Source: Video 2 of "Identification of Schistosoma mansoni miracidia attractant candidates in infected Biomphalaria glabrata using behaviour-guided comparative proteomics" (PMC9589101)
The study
The authors film miracidia, the free-swimming larvae of the parasite S. mansoni that infect snails, before and after adding snail-conditioned water (SCW) from Biomphalaria glabrata snails, either uninfected or at several times after exposure to miracidia. They also compare the proteins in these waters.

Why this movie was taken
It is the representative video for SCW from naïve (uninfected) snails; other videos show plain Milli-Q water and SCW from exposed snails. Miracidia, hatched from eggs taken from infected mouse livers, were recorded under a light microscope (15 frames per second) for one minute before and one minute after adding 2 µL of SCW. The naïve data came from an earlier study using 200 µL drops on petri dishes. No fluorescent marker is described. Some liver particles may remain in the water. The paper does not name the dark red object. Single view, played at 2× speed, no printed clock; the moment of addition is not marked in the two frames seen. Scale bar 1 mm.

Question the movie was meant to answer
Does the number of miracidia in view, or their speed, turning or time in view, differ before and after the water is added?

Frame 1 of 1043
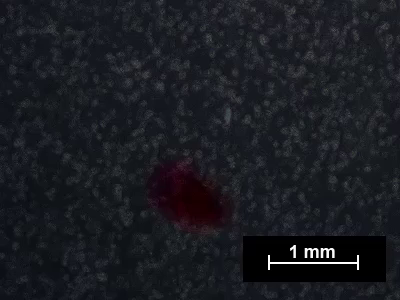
The miracidium is a short-lived, non-feeding larva about 0.15 mm long that must find a snail within hours, living on stored glycogen. Beating cilia on its epidermal plates drive it through the water, and sensory endings, many around the apical papilla, feed a small nervous system that adjusts its course. In other work, miracidia in plain water swim fairly straight at around 2 mm per second, whereas snail-derived molecules make them turn more, and sometimes change speed, so that they stay near the source. The experiment asks whether chemical cues released by uninfected *B. glabrata* are enough to trigger this switch from dispersal to local search, which would raise the number of larvae in view and the time each stays there.

The larvae are presumably still in their baseline state, since filming began before the water was added. One pale, elongated body, about 0.2 mm long and lying just beyond the dark object, has the right size and shape for a miracidium, but only movement can confirm it. The many rounder grains could be liver particles or background texture, and the dark object, nearly 1 mm long, is far too large to be a larva. In this dim image other miracidia could be missed, and a single frame says nothing about swimming.

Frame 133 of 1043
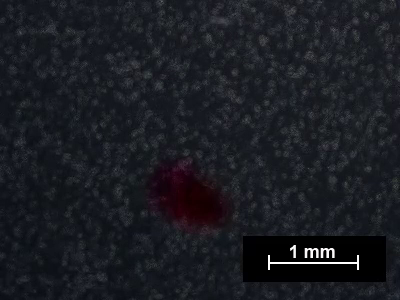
Miracidia are dispersing: most swim straight through the field on ciliary power, as expected before a host cue arrives. The pale body beyond the dark object swims out past the far edge within a few frames, which confirms it as a larva. A second crosses beside the scale bar and leaves at the left, and two fast ones, entering from the near edge and from beside the dark object, cross together near frames 111–125. With a slower larva also present, up to four are in view for a moment.

The fast larvae advance a steady 0.5–0.75 mm every two frames. If the two minutes are shown evenly this is roughly 2.5–3 mm per second, close to the 2.2–2.4 mm per second measured for freshly hatched larvae [PMC3040701], and the even strides argue that frame timing is regular. The slower larva, first seen below the dark object near frame 93, covers only about 0.2 mm in the same time and wanders on a winding path, so slow, turning swimming already occurs without a cue.

The grains and the dark object stay put, so no current carries the larvae. The fixed grains look more like background texture or settled debris than suspended particles. Nothing marks the addition of snail water, so this is probably still baseline.

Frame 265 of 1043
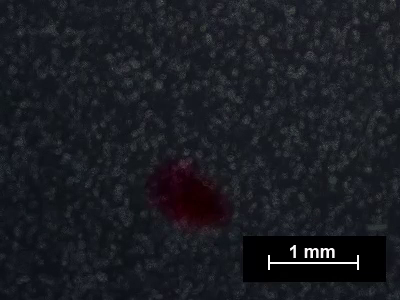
Miracidia keep crossing the field on separate, mostly straight paths, still the pattern of dispersal. Early on, two are present at once, one near the far left and one lower down near the left edge, while the slow larva wanders among the grains beyond the dark object before leaving at the far edge near frame 147. The field is then empty for about 30 frames.

The later sightings are different larvae and not one animal on an arc. One crosses the whole field from the right to the left edge (about frames 189–201), another runs diagonally from the upper right to the lower left (215–227), a third heads down and to the right past the dark object (239–247), and the last is just entering at the right edge, close to the scale bar. The fast crossers advance about 0.6–0.7 mm every two frames, roughly 2.5–3 mm per second if the two minutes are shown evenly, so each is in view for only a second or two.

Their headings differ while the grains stay put, so each larva steers itself with its cilia and nervous system. Only the slow larva turns repeatedly, which shows that individuals vary before any cue is given.

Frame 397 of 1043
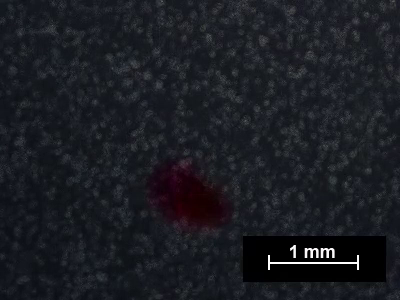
Miracidia are passing through more often, with at least nine crossings in this interval, but each runs through and leaves, so this is still dispersal. Early on, two slender bodies lie above the dark object about 0.75 mm apart with their long axes tilted in opposite directions, because two separate crossers happen to meet. The field is empty for a while near frames 337–351, and then two more cross together, nearly 2 mm apart.

Most tracks run edge to edge in nearly straight lines, some across the whole field and others down or up past the dark object. Their strides of about 0.5–0.65 mm every two frames, roughly 2.2–2.8 mm per second if the two minutes are shown evenly, match those of the earlier crossers.

The opposing headings rule out a shared current, so each larva steers by its own ciliary beating. One body of the first pair looks slightly bent, which could be blur along a curved path. The brief doubling is chance overlap and not gathering, because neither larva turns toward the other or stays. The addition should still be ahead, near frame 520.

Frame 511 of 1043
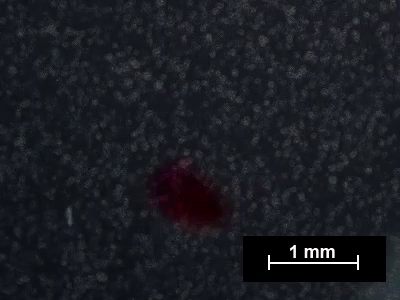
Miracidia are still crossing the field without gathering, so the behaviour remains dispersal with no sign of local search. Two are present at once early on, nearly 3 mm apart, one near the far edge and one below the dark object, and later moments show none, one or two.

At the end one larva enters at the far left corner and swims down the left side. It is seen at four successive positions from frame 505 to 511, about 2.2 mm in all, along a path that bends only slightly. Its strides of about 0.75 mm every two frames correspond to roughly 3 mm per second if the two minutes are shown evenly, so it is a fast, steady cruiser. Another larva crosses ahead of it from the right and leaves at the left edge near frame 507.

A faint brightening now enters the corner beyond the scale bar while the grains stay put. Given the expected timing it is probably the pipette arriving, but no drop is visible, and no snail-cue response can be inferred yet.

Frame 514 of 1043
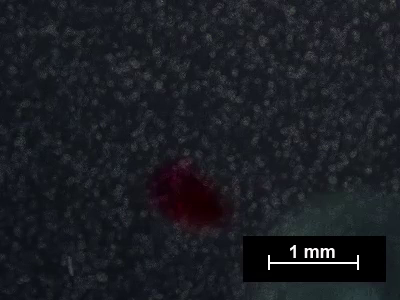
The miracidium left of the dark object is still cruising on ciliary power, presumably untouched by snail cues. It is the larva that entered at the far left corner, and it moves another 0.55 mm nearly along its own long axis toward the near edge of the field. If the two minutes are shown evenly this took about 0.23 s, or roughly 2.4 mm per second, a little slower than its previous strides but within the range of the other crossers and of freshly hatched larvae in other work [PMC3040701].

The faint brightening has grown within these few frames into a broad, blurred shape beside the scale bar, which supports the pipette interpretation. The grains stay put, so the larva is not being swept along. It is about 2 mm from the shape. Diffusion alone would need many minutes to carry snail molecules that far, so an early response would depend on mixing or on larvae swimming into the cue.

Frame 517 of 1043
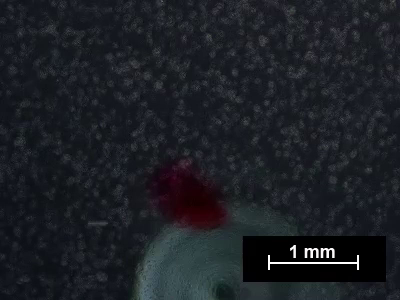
The snail cue is probably about to reach the larvae: the blurred shape sweeps in and ends as a rounded, translucent form with a dark central opening, which is the pipette tip and its bore. Whether any drop has been released cannot be seen.

The miracidia show no sensory response that can be read here. The steep larva left of the dark object was heading straight for the near edge, and its next stride would take it out of view. A different larva then enters level at the left edge and is almost 1 mm further in by the end of the interval. That stride is longer than the usual 0.5–0.75 mm, so it may be a fast larva or a frame may have been dropped here, and I would not take a speed from it.

The grains beside the tip stay put, giving no sign of mixing. The dark object remains visible in front of the tip. Related assays use an inverted microscope [PMC6358113], so it is more likely a translucent mark on the dish floor than tissue in the water.

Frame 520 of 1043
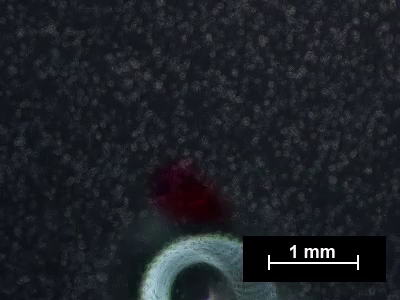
The larva nearest the pipette is still swimming, and its path has carried it to where the snail cue is probably about to enter. The slender body left of the dark object moves about 0.5 mm further in the same direction, tilting slightly, and comes within roughly 0.4 mm of the tip. Cilia drive this, since the more distant grains stay put. It is the same larva that came in at the left edge, holding its heading, so nearness to the tip has not made it turn.

The body can then no longer be followed in open water. A faint streak appears within the dark object, in line with the path and about 0.65 mm further on, which is one ordinary stride. It is therefore probably the same larva passing over or behind a translucent mark.

The tip has come into focus with a wide, clear bore, so it is probably nearing the water. The nearby grains fade and a faint haze appears, perhaps from a disturbed surface, shadow or released fluid. Neither delivery nor a chemosensory response is established.

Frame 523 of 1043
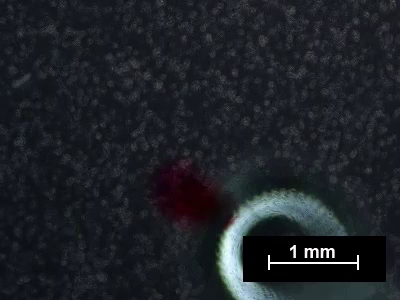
A miracidium is again swimming in the far left of the field, and the snail cue still has no demonstrated effect. This slender body, about 0.25 mm long, lies about 3 mm from the pipette tip and was not visible there at frame 520. It is a different larva from the one last seen near the tip, because the two positions are more than 2 mm apart, farther than any larva here has swum in so few frames. The faint streak within the dark object is gone, so that larva's fate stays unknown.

The pipette has moved nearly 1 mm sideways, and the haze has moved with it, while the grains at its former position have reappeared in place. The fading was therefore probably shadow or glare from the tip and not released fluid. No drop or flow is visible, so the larvae may still be sensing plain water. Even if some snail water has escaped, diffusion could not yet have carried it to this distant larva.

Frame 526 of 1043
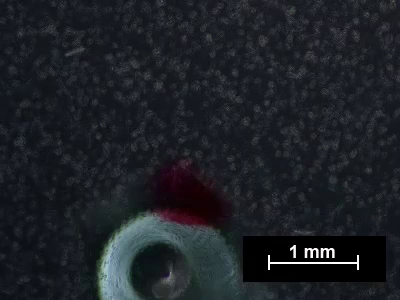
The larva in the far left of the field is still cruising, with no sign that it has switched to local search. The slender body has advanced about 0.7 mm, nearly along its own long axis, and its tilt has flattened by only some 10–15°, as expected from steady ciliary swimming with a slight course correction. If the two minutes are shown evenly this is roughly 2.9 mm per second, at the fast end of the larvae seen so far.

A second, fainter slender body lies nearly level just above the scale bar, where the pipette had blocked the view. It is probably another miracidium, but one sighting cannot confirm that. The pipette has moved back more than 1 mm beside the dark object, so it is still being positioned.

A bright glint now sits inside the bore. Fluid or a reflection could cause it, and the plain-water movie shows a similar glint before its drop is released. Release is therefore not shown, and the swimming larva is about 2 mm from the tip, so it is probably still in cue-free water.

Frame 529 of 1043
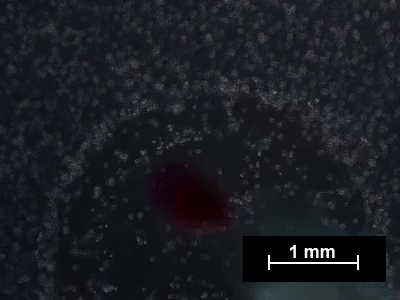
The snail water has very probably now been delivered, so the larvae are at the start of the test of their response. In one abrupt step, the grains are swept out of a dome about 3.5 mm wide around the pipette and pile up along its edge, while the tip withdraws to a blur. Outward flow from the drop would do this. A drop of plain water clears a similar dome in the control movie, so the push is mechanical and needs no snail molecules. The grains are therefore loose particles, not background texture as I suggested earlier. The dark object stays put, as a mark on the dish would.

Just before release, both larvae were swimming: the left one advanced about 0.7 mm along its axis and the one above the scale bar about 0.6 mm, confirming it as a miracidium. Afterwards neither can be found clearly. The one above the scale bar was a single stride from the right edge and has probably swum out, and the left one was close to the far edge of the field. Flow may carry cue and larvae across millimetres far faster than diffusion, so early displacement should not be read as chemotaxis.

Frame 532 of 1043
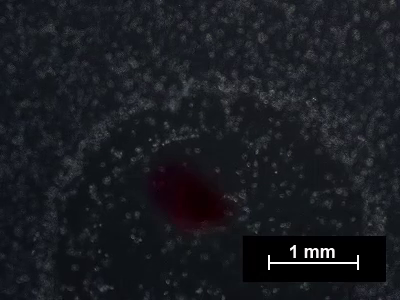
At least one miracidium is swimming normally just after the probable delivery, and its path takes it toward water that now probably contains snail cue. A slender body appears beyond the cleared zone, then about 0.5 mm further on, at the grain rim, having moved roughly along its own long axis. If the two minutes are shown evenly this is about 2 mm per second, within the range seen before delivery. The outer grains stay put and those inside the dome shift only slightly, mostly outward on the left, so ciliary beating must drive this inward movement. It is not being carried by the drop.

The pipette is gone and the dome has almost stopped changing, so the strong outward flow was brief. The rim marks where the grains were pushed, but the dissolved cue may have spread more or less far. One inward step along an existing heading fits chance arrival as well as attraction. Whether the larva turns or lingers once its sensory endings meet the cue remains untested.

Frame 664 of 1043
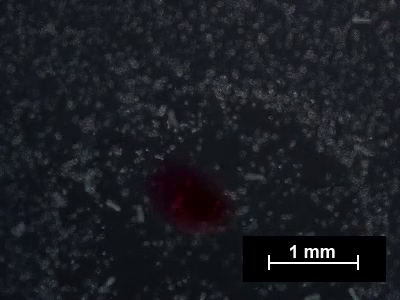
The miracidia switch from dispersal to local search, and it begins at the edge of the drop. The larva that reached the rim apparently goes just inside, turns back within about half a second, follows the rim to the left and then stops travelling. From about frame 547 to 599, some 6 s, it bends and swivels on one spot just outside the left rim, its stride falling from about 0.5 mm to about 0.1 mm per two frames, or roughly 2 to 0.4 mm per second. Another larva works back and forth along the upper rim near frames 569–590.

Arrivals then outnumber departures. Two or three larvae are in view at first, several gather at the left and upper rim, and about ten are present by the end, roughly 15 s after delivery if frames are evenly spaced. Snail molecules probably act on the sensory endings to make larvae turn and slow, which holds them there; added attraction is not excluded. In other work larvae slow and take more twisted paths in active snail fractions [PMC6358113].

In the plain-water movie a drop clears a similar dome, yet usually none to two larvae are in view afterwards and they swim on with little extra turning. The drop itself and the cleared background therefore do not explain this gathering. The left rim breaks up where larvae gather while the right rim partly persists, so their cilia are probably stirring the grains.

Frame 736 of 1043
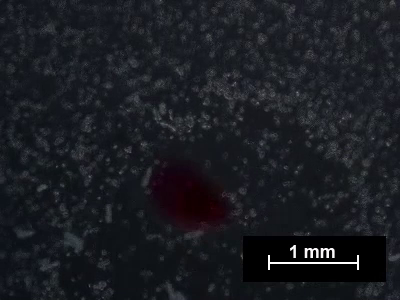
The miracidia reach their densest gathering, which strengthens the case for local search. Roughly ten to a dozen slender bodies are present at most moments, against an average of about one before delivery, and the number is highest in the second half of this interval. If frames are evenly spaced, this lasts about 8 s, several times longer than a larva cruising straight would need to cross the field. Larvae are probably turning back because snail molecules keep their sensory endings stimulated, as the first larva at the rim did, although new arrivals must also be adding to the count.

The larvae keep changing places and headings, mostly left of and below the dark object and along the left part of the old rim, with a few visiting the cleared water to its right before that side empties again. Some bodies look bent, as expected in turning larvae, though overlapping neighbours could look the same. Distant grains stay put while those among the larvae keep shifting, consistent with stirring by cilia. The crowd is now too dense to follow each larva reliably, so average speed and turning cannot be compared with baseline here.

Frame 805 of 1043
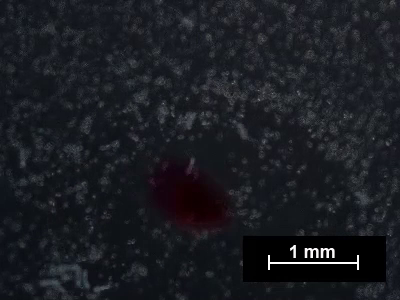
The miracidia keep up their local search, and it is centred on the left and lower-left margin of the cleared zone, not its middle. If frames are evenly spaced, this adds about 8 s, with several to about ten larvae visible at each moment. About three quarters of them lie left of the dark object and very few to its right. They regroup constantly: slender bodies crowd toward the lower left, spread up the left side, then nearly vacate it, leaving a tight cluster near the lower edge while a few others reach the dark object and the upper rim.

In other work, miracidia turn back when snail cue weakens, which could hold them near the edge of the drop, where the first larva turned; uneven spread of the cue is equally possible. One body left of the dark object is strongly curved, as a turning larva would be, although two overlapping larvae could produce it. The clusters include crossing bodies and dissolve within a few frames, so they are probably chance encounters, not attachment. Most grains beyond the dark object stay put, so bulk flow is unlikely to hold the larvae there.

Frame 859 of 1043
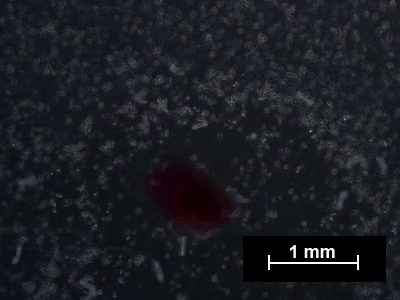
The miracidia keep up their local search, but they now range around more of the cleared zone, so the left-sided bias I described at frame 805 looks temporary. The tight lower-left cluster breaks up quickly, supporting chance encounters over attachment. Larvae then appear beside the dark object and on the right, where nearly a third of them now lie, and by the end a few are near the right rim, two are just below the dark object, and others remain at the lower left.

About ten larvae stay visible, roughly 38 s after the probable delivery if frames are evenly spaced, so sensory adaptation or dilution of the snail cue has not visibly ended the gathering. The wider range could reflect cue spreading by diffusion and ciliary stirring, or just continued random turning within it. An arched body near the dark object and a bent one to its left fit turning, but the V-shaped form on the left is probably two overlapping larvae. The crowd remains too dense to give an average speed or turning rate.

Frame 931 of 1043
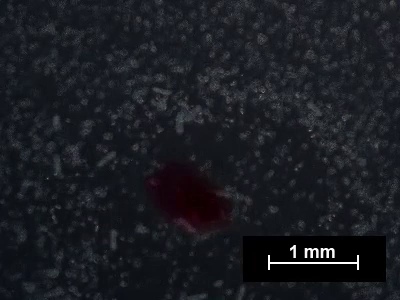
The miracidia are still in local search about 46 s after the probable delivery, if frames are evenly spaced, so the gathering has lasted far longer than a single straight crossing of the field. Several slender bodies, often about ten, remain in view. They first spread to both sides of the dark object, then crowd to its left, and end mostly on the left and at the upper rim while the right empties. The left-sided bias therefore recurs, and I was too quick to call it temporary.

Some larvae now swim well beyond the upper rim, among undisturbed grains, and there they are sparse enough to follow. One heads out to the far left corner of the field, reverses, and swims back toward the cleared zone, all between about frames 899 and 911, or roughly 1.4 s. This turn-back is what other work describes for miracidia that leave snail cue [PMC6358113], and it is a direct way to keep larvae near the source. Its strides outside are mostly about 0.3–0.5 mm per two frames, a little shorter than those of baseline crossers. An L-shaped body left of the dark object may be a larva in a sharp turn, or two overlapping.

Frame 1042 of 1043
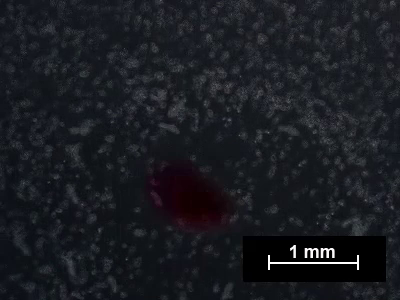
The miracidia are still in local search as the recording ends, about 59 s after the probable delivery if frames are evenly spaced. Roughly six to ten slender bodies remain in most views, against an average of about one and a brief maximum of four before, so any sensory adaptation or dilution of the snail cue has not ended the gathering. The larvae start crowded at the lower left, then spread above and to the right of the dark object, and finish scattered around much of the cleared zone's margin.

Larvae that overshoot the upper rim can still turn back. Between about frames 1021 and 1033, roughly 1.4 s, one swims out among the undisturbed grains toward the far edge, reverses, and returns across the rim into the cleared zone. Some of the gathering is therefore retention by turning and not only replacement by newcomers, though both probably contribute. A curved larva shows through the left margin of the dark object, which fits a translucent mark and makes the faint streak at frame 520 more plausibly a larva.

The movie supports more larvae in view after naïve snail water. The plain-water movie shows no such rise, so the drop alone is not enough, although each condition is seen here in only one recording.

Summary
Miracidia swim by beating epidermal cilia and steer with sensory endings that, in other work, detect snail molecules and switch larvae from dispersal to local search. Times assume the frames span two minutes evenly, which the regular strides of the baseline larvae support. For about the first 60 s (frames 1–527), larvae mostly crossed the field in nearly straight lines at roughly 2.3–3 mm per second, averaging about one in view and never more than four; one slow larva wandered (frames 93–147). The pipette arrived near frame 511, and the drop was very probably delivered by frame 529 (about 61 s), when grains were abruptly pushed outward. One larva then swam to the rim, turned back, followed the rim and lingered there for about 6 s (frames 547–599). By frame 664 (about 76 s) roughly ten larvae were present, with a peak of about a dozen near frames 700–740. About six to ten remained in most views to frame 1042 (about 120 s), constantly regrouping. Larvae that left the zone were seen reversing and swimming back (frames 899–911 and 1021–1033). Snail molecules probably keep them turning back within the cue.

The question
Largely yes. The number of miracidia in view rises about tenfold, from an average of about one before delivery to about eight to twelve afterward. Turning increases in the larvae that can be followed: baseline paths are mostly straight, whereas after delivery larvae reverse, loop and swivel at the rim. Time in view also lengthens for some, since one larva lingered about 6 s against one to two seconds for a typical baseline crossing, but part of the count may still be replacement by new arrivals. Speed falls in the lingering larvae, from about 2 to about 0.4 mm per second, but the later crowd is too dense for a fair average. In other work naïve snail water cut speed by about 20% and raised path tortuosity by about 70% [PMC6744689]. In the plain-water movie the drop clears a similar grain-free dome, yet about 0.5 larvae are in view before and after, with little extra turning. The drop itself and the clearer background therefore do not explain the response. This rests on one recording of each kind.

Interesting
The switch starts at the rim and not in the centre: the first larva turns back just inside it and then bends and swivels just outside it (frames 535–599). Larvae may respond to a change in cue concentration as they cross a boundary. Confidence is high for the behaviour and low for the cause, since one slow wandering larva was present before delivery too. Testing: add a tracer dye to the drop and map turns against its gradient.

Larvae favour the left and lower-left margin over the centre and right of the cleared zone, most strongly at frames 737–805, when about three quarters lie left of the dark object. The bias fades and partly returns, so uneven cue or shifting clusters are both possible. Confidence is moderate for the pattern and low for the cause. Testing: repeat with the drop placed in different positions and compare with the dye map.

Grains among the larvae keep shifting while distant ones stay put, whereas in plain water, with few larvae, the rim keeps its shape. Gathered larvae may stir the water and spread the cue, altering what others sense. Confidence is moderate for stirring and low for its effect on cue. Testing: track beads and dye with swimming versus immobilised larvae.

